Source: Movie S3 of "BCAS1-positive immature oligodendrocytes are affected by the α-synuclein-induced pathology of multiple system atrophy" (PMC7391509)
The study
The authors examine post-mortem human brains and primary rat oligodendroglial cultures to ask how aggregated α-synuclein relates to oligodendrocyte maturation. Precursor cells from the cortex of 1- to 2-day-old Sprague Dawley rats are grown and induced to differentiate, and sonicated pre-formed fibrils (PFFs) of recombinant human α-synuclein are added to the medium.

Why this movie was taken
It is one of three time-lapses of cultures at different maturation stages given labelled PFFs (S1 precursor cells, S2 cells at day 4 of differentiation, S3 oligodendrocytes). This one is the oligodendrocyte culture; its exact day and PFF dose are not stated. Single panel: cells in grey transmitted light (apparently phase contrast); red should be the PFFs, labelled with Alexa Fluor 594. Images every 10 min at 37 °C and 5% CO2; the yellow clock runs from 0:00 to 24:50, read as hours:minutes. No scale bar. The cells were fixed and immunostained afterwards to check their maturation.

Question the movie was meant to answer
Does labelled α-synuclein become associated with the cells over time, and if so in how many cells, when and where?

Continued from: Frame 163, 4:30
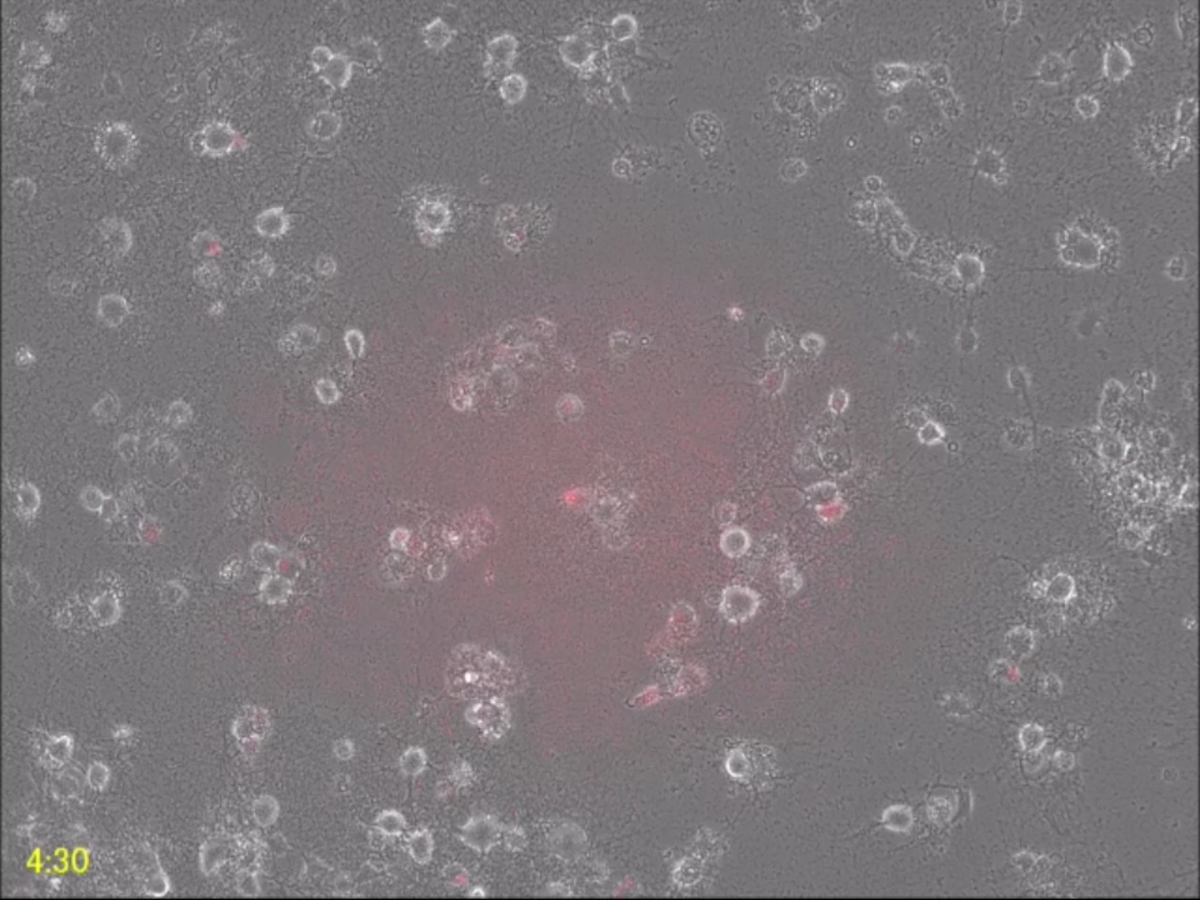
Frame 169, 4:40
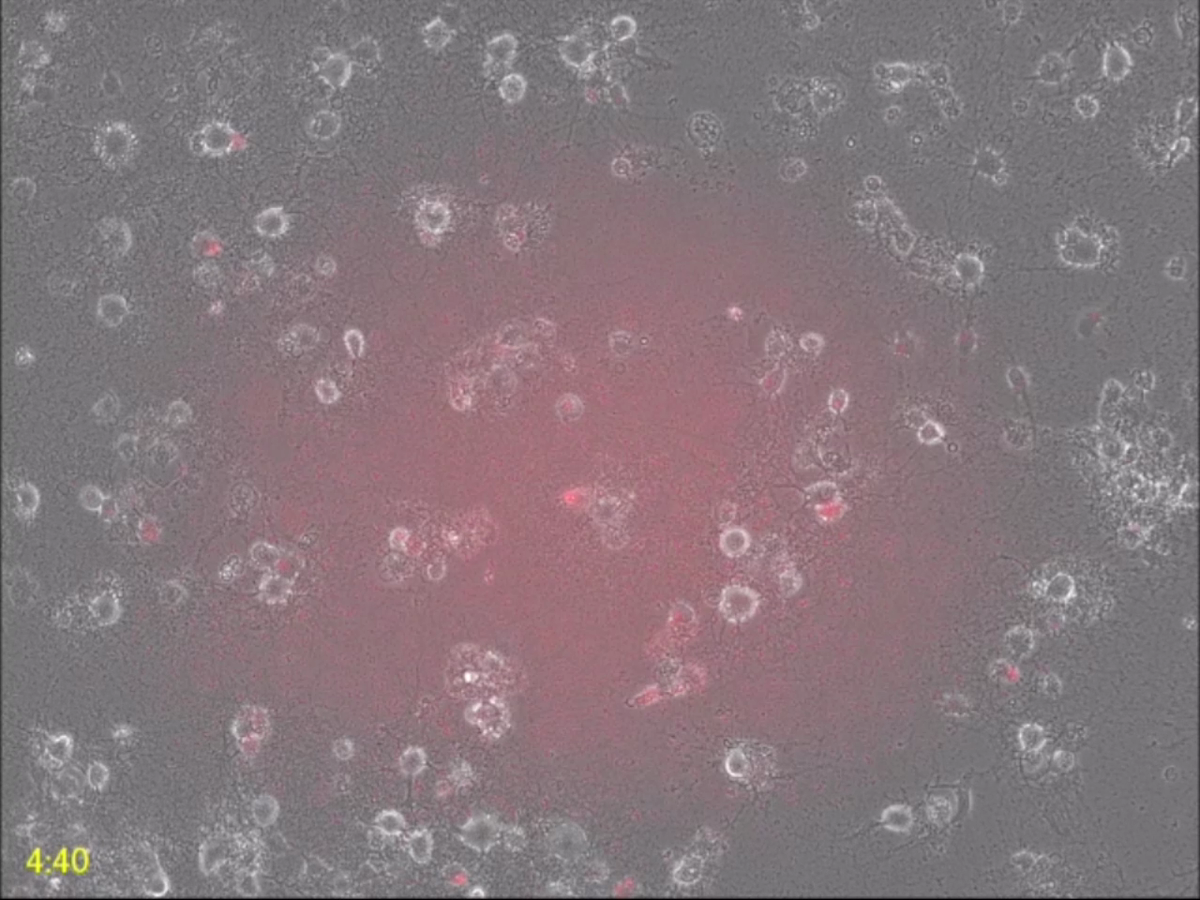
The oligodendrocytes probably did not take up a fresh wave of fibrils in these ten minutes. The diffuse Alexa 594 haze brightens and widens across cells and bare dish alike, while faint signal appears on several scattered cells outside its core. Such synchrony suggests brighter excitation or display scaling revealing fibrils already bound, so the labelled minority at 4:30 was probably undercounted.

Several of the newly visible spots lie on low-contrast bodies, but these are not all dead. The isolated one toward the right edge is a thin, flat cell that had processes at the start and was never a bright soma that collapsed, so it may be a living, spread cell of another type or stage. Two refractile somata right of centre still lack a distinct focus despite the stronger haze. The focus on the central granular remnant and the labelled partner of the refractile cell keep their positions, as expected of stable aggregates.

Death continues sparsely: in the upper-left cluster, a small bright partner loses its sharp outline beside its larger neighbour, probably by lysis, without gaining a clear focus.

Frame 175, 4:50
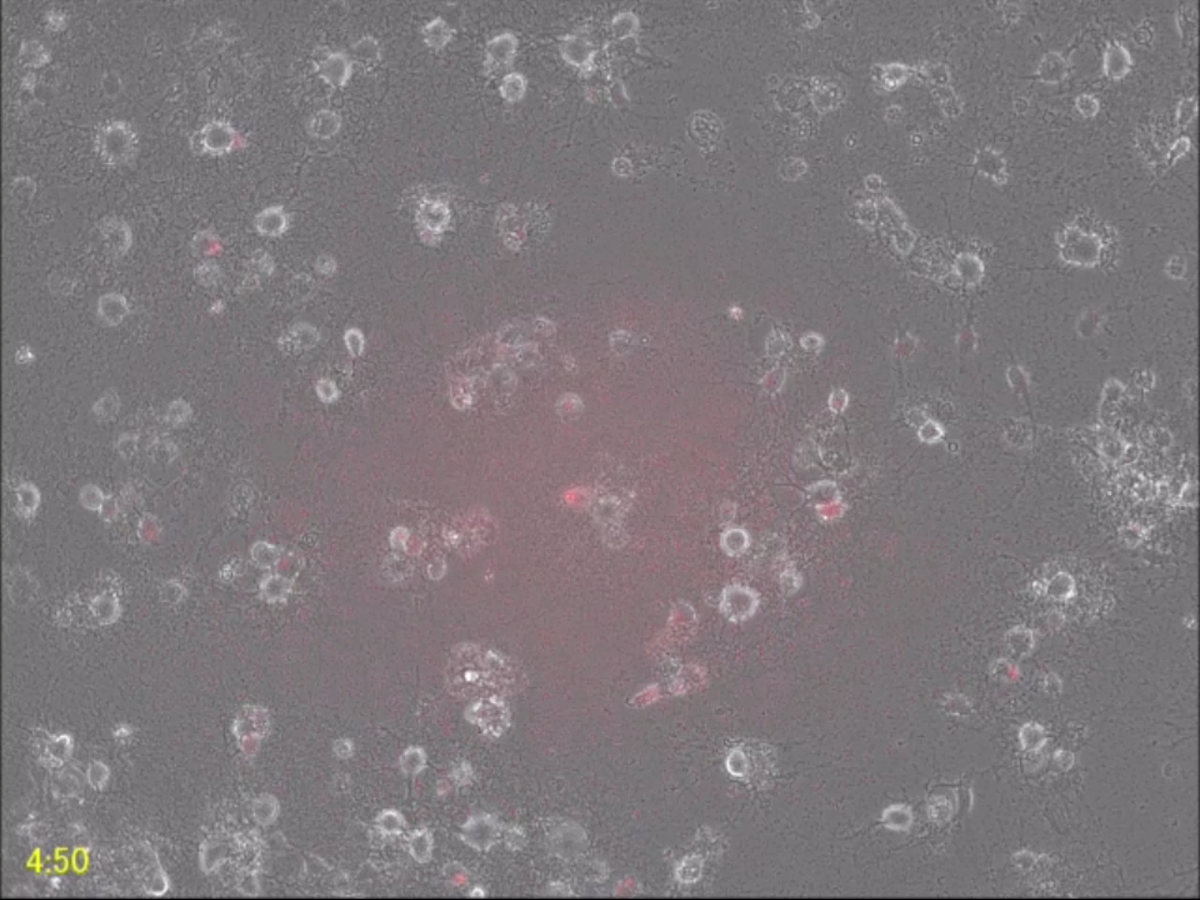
The oligodendrocytes show no clear new fibril uptake in these ten minutes. The diffuse Alexa 594 haze shrinks and dims over cells and bare dish together, which supports the earlier reading that its 4:40 rise came from illumination or display scaling.

Against this weaker background, compact foci persist on the central granular remnant, the small partner of the refractile cell and the elongated remnant. They stay in place, as expected of fibrils held on membrane, debris or in endosomes, although one interval cannot distinguish these. Fainter signals, such as that on the isolated flat cell toward the right edge, nearly disappear with the haze; the cells probably did not release or degrade fibrils that fast, so such sites should not be counted as firmly labelled or unlabelled.

Most somata keep their refractility, so death is sparse. In the cluster at the top, a round cell beside a larger soma loses its crisp bright rim without gaining a focus, probably early lysis.

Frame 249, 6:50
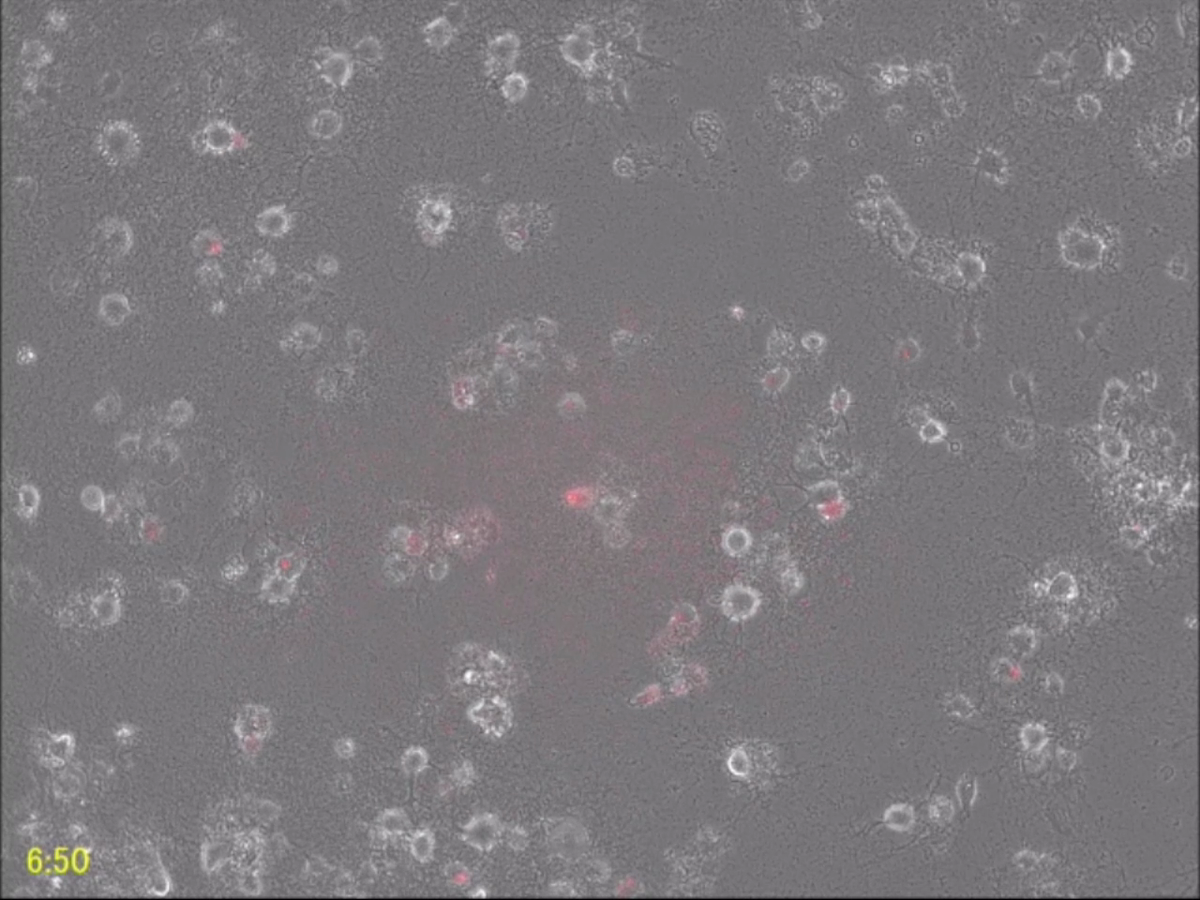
The culture keeps concentrating fibrils at a few fixed sites while death slows to scattered losses. Alexa 594 signal sharpens on a small cell in the cluster left of the central granular remnant and on another in the group farther left, both clearer at 6:50 although the haze, after rising and falling, is weaker than at 4:50. That contrast favours real local build-up, by clustering on membrane or collection in endosomes, though some gain may come from the darker background. The central focus stays put and stands out strongly, so fibrils are retained over hours, with no visible clearance.

Two small refractile cells below the upper-left clusters fail one after the other: the elongated one becomes a pale ghost at 5:20, while the round one dims from 5:20 and is gone by 5:50. Neither acquires a clear focus by 6:50, although that is within the delay seen at other remnants. In both labelled clusters a refractile neighbour of the focus also fades by 6:50. The two large ring-like somata right of centre stay refractile and unlabelled. So most label still lies on or beside failed cells, but a recent lysis does not ensure it: accumulation seems to depend on the individual remnant, perhaps its exposed surface or chance capture of a larger aggregate.

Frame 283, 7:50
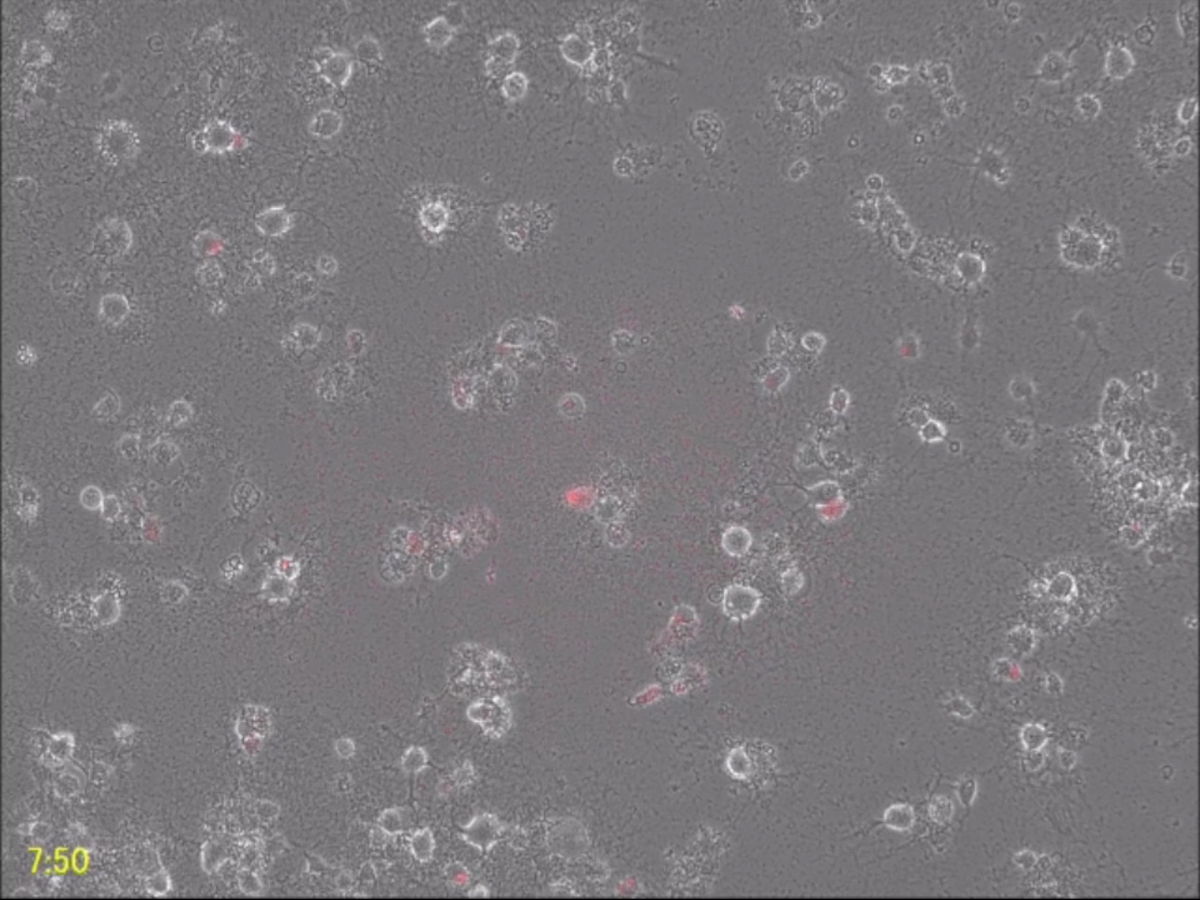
The culture mostly holds on to fibrils it has already gathered. The foci on the central granular remnant, the elongated remnant and the small partner of the refractile cell keep their positions for another hour. The haze swells at 7:00 and has largely faded by 7:50, yet these foci remain, so their label is firmly held by membrane, debris or slowly degrading endolysosomes. No clear wave of newly labelled cells appears. Supply of capturable fibrils may be slowing, or further uptake may be too dim to detect.

The labelled cell left of the central group becomes more compact and refractile around its focus. It could be rounding or condensing under stress, although sharper focus may contribute, and this cannot be attributed to its fibrils.

Death remains sparse: near the left edge, one refractile soma becomes a pale granular remnant without gaining a clear focus, probably by lysis. The two large ring-like somata right of centre still exclude visible label, so hours of exposure alone do not ensure detectable accumulation.

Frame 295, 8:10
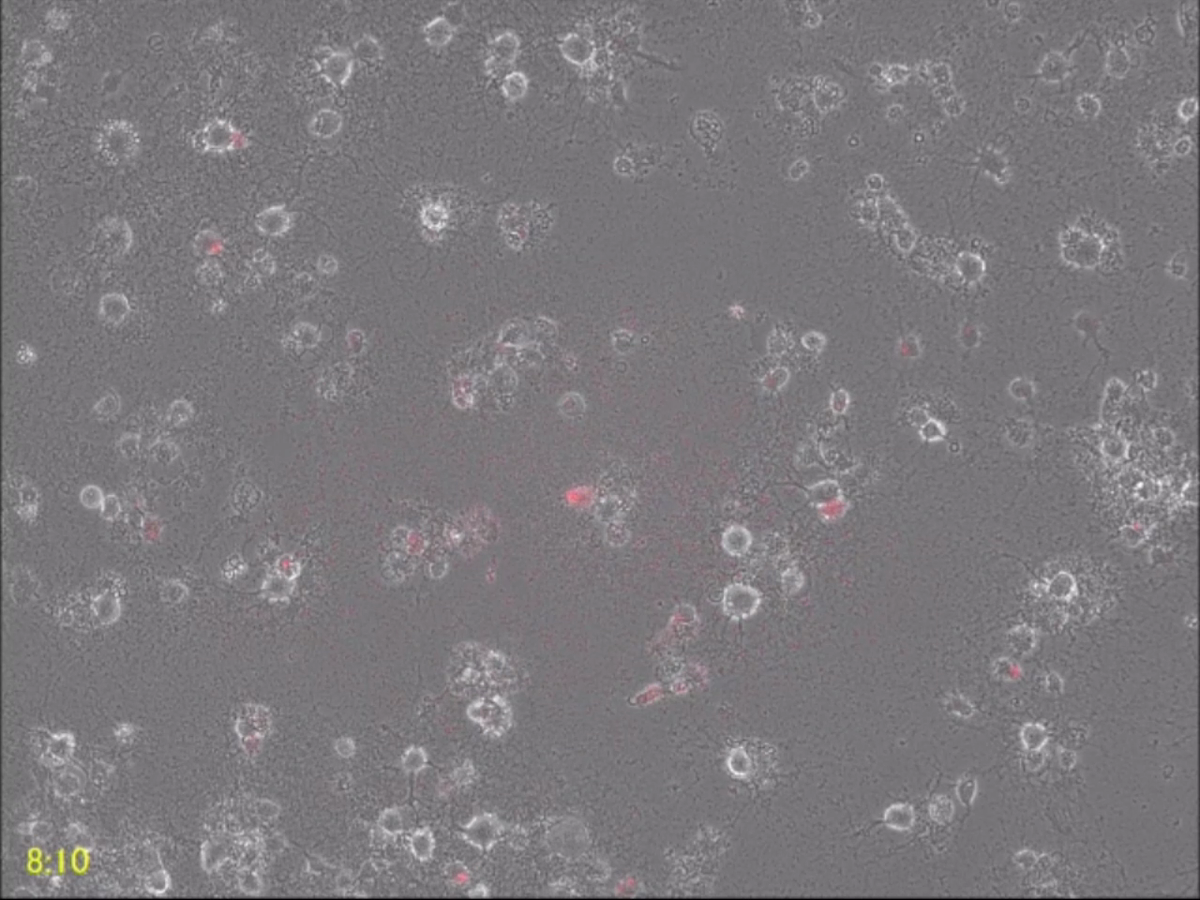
The oligodendrocytes keep the fibrils they hold, with no clear new wave of labelling, while a few more cells fail. The haze rises at 8:00 and falls by 8:10, but the dense focus on the central granular remnant, the elongated remnant and the partner of the refractile cell stay fixed, so retention still outweighs any visible clearance. The small spot on a pale, flat cell toward the right is faint but has grown slowly over several hours and does not vanish with the haze, so gradual capture there is credible.

Death remains scattered. A refractile soma near the upper-right corner loses its bright rim at 8:00, probably by lysis. The spiky soma above and left of centre loses its clear dark interior and becomes granular, perhaps an early collapse, although a small focus shift could contribute. Near the bottom, a smooth, pale disc marks a soma that failed hours ago, as if its leaky membrane or nucleus had swollen with water; it does not visibly grow now. None gains a distinct focus, so these failures occur without detectable fibril accumulation, though sub-threshold binding and fibril toxicity are not excluded.

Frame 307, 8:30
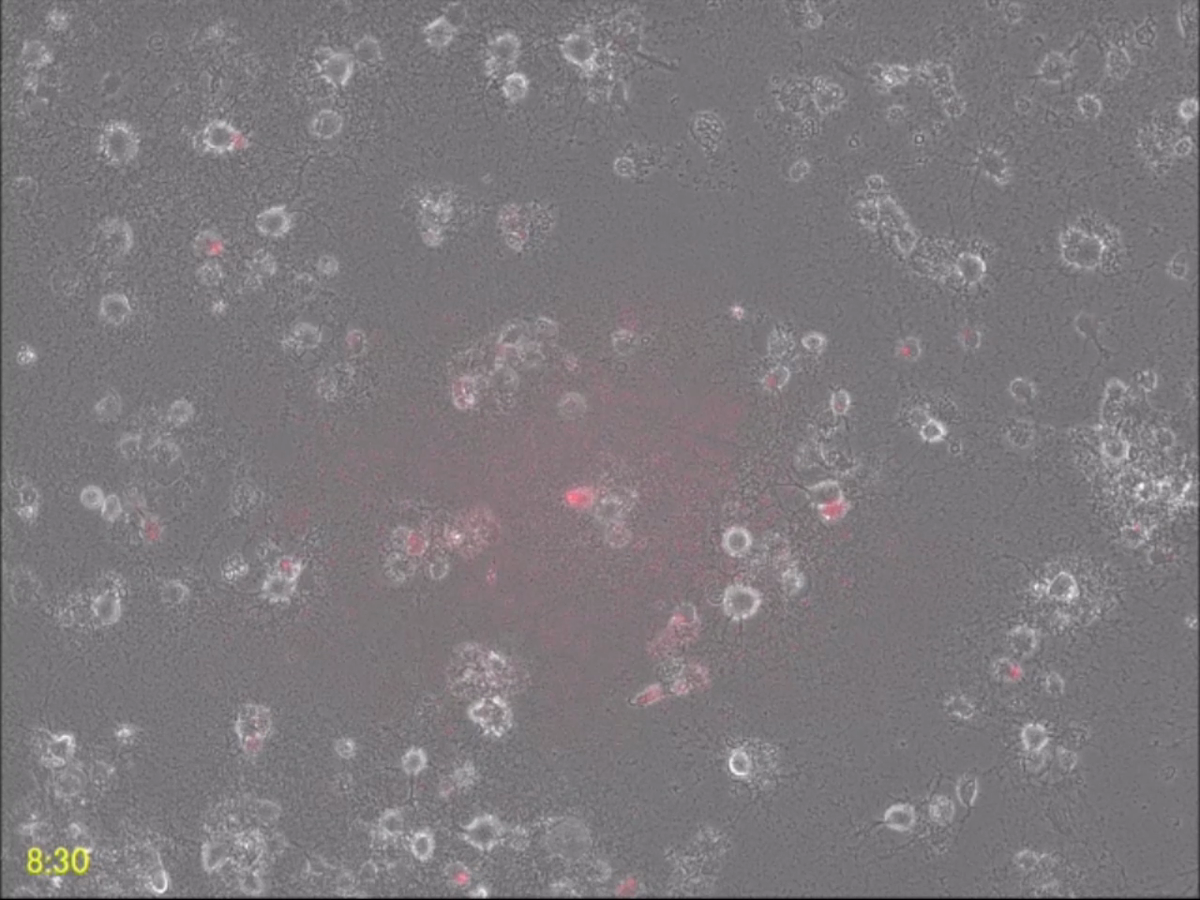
The spiky oligodendrocyte above and left of centre now completes its collapse. Its loss of a clear interior at 8:10 was therefore an early failure, not just a focus shift. By 8:20 its bright, compact soma has become a pale, granular, elongated remnant, which persists at 8:30. An early internal change followed by abrupt loss of refractility fits failing volume control and then membrane rupture. The remnant stays attached and gains no clear fibril focus within about ten minutes, so freshly exposed membrane does not capture visible amounts at once.

Elsewhere, fibrils stay where they were: the central focus, the elongated remnant and the partner of the refractile cell hold their label. The haze strengthens over cells and bare dish together, so the slightly clearer spot on the pale cell toward the right need not mean new capture in this interval. The swollen disc near the bottom persists without obvious further expansion, and the two large ring-like somata remain refractile and without clear foci.

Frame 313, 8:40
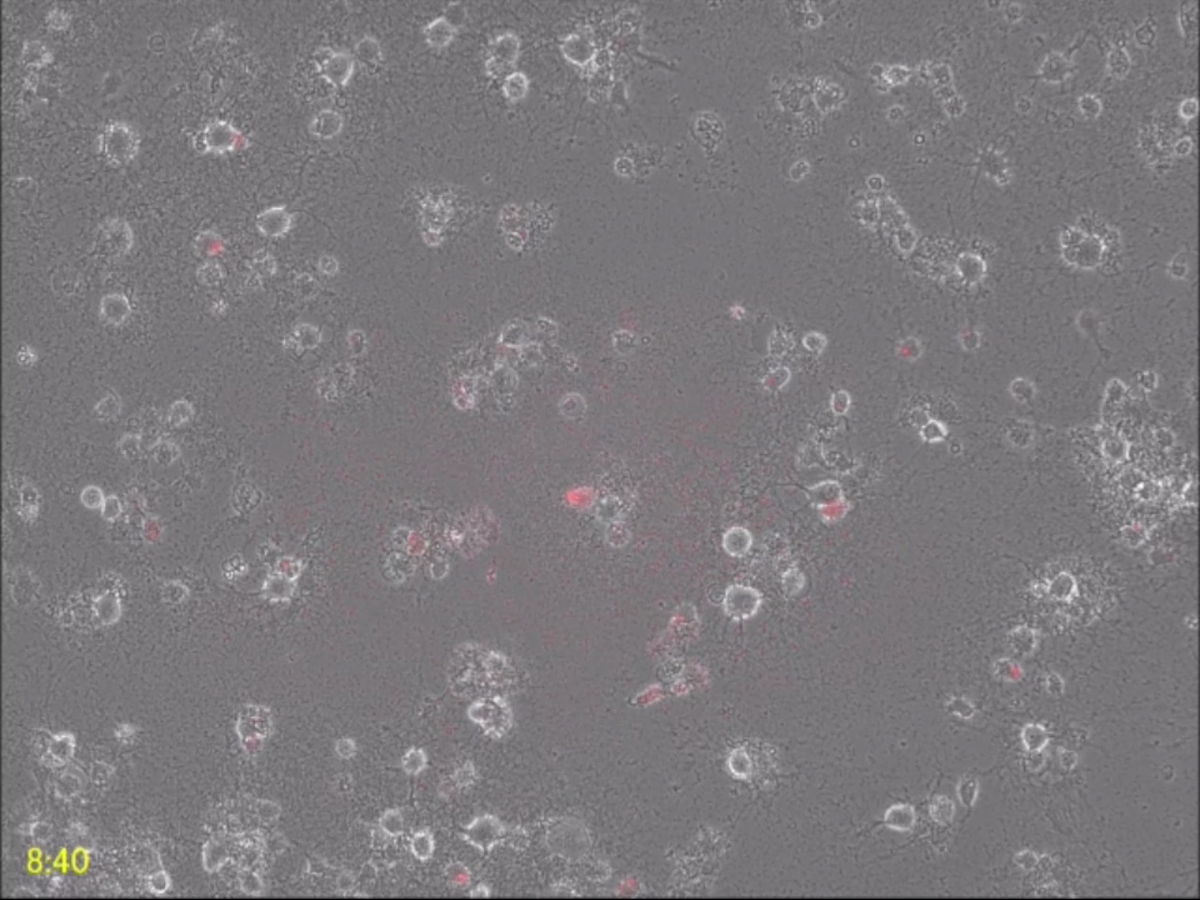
The oligodendrocytes hold steady for these ten minutes, with no convincing new uptake and no clear new lysis. As the haze drops sharply over cells and bare dish, the focus on the central granular remnant, the elongated remnant and the partner of the refractile cell stay in place, as expected of fibrils firmly held by membrane, debris or endolysosomes. The broad granular remnant below and left of centre loses its faint tint with the haze, so that signal was probably background. By contrast, the small spot on the pale cell toward the right keeps its strength as the haze falls, which supports bound fibril there.

The soma touching that broad granular remnant still shows a smooth, bright-rimmed compartment on one side, which has come and gone with focus for hours. It is probably a long-standing bleb or vacuole of a stressed cell rather than new swelling. It carries no clear fibril focus, and the two large ring-like somata also remain refractile and without clear foci.

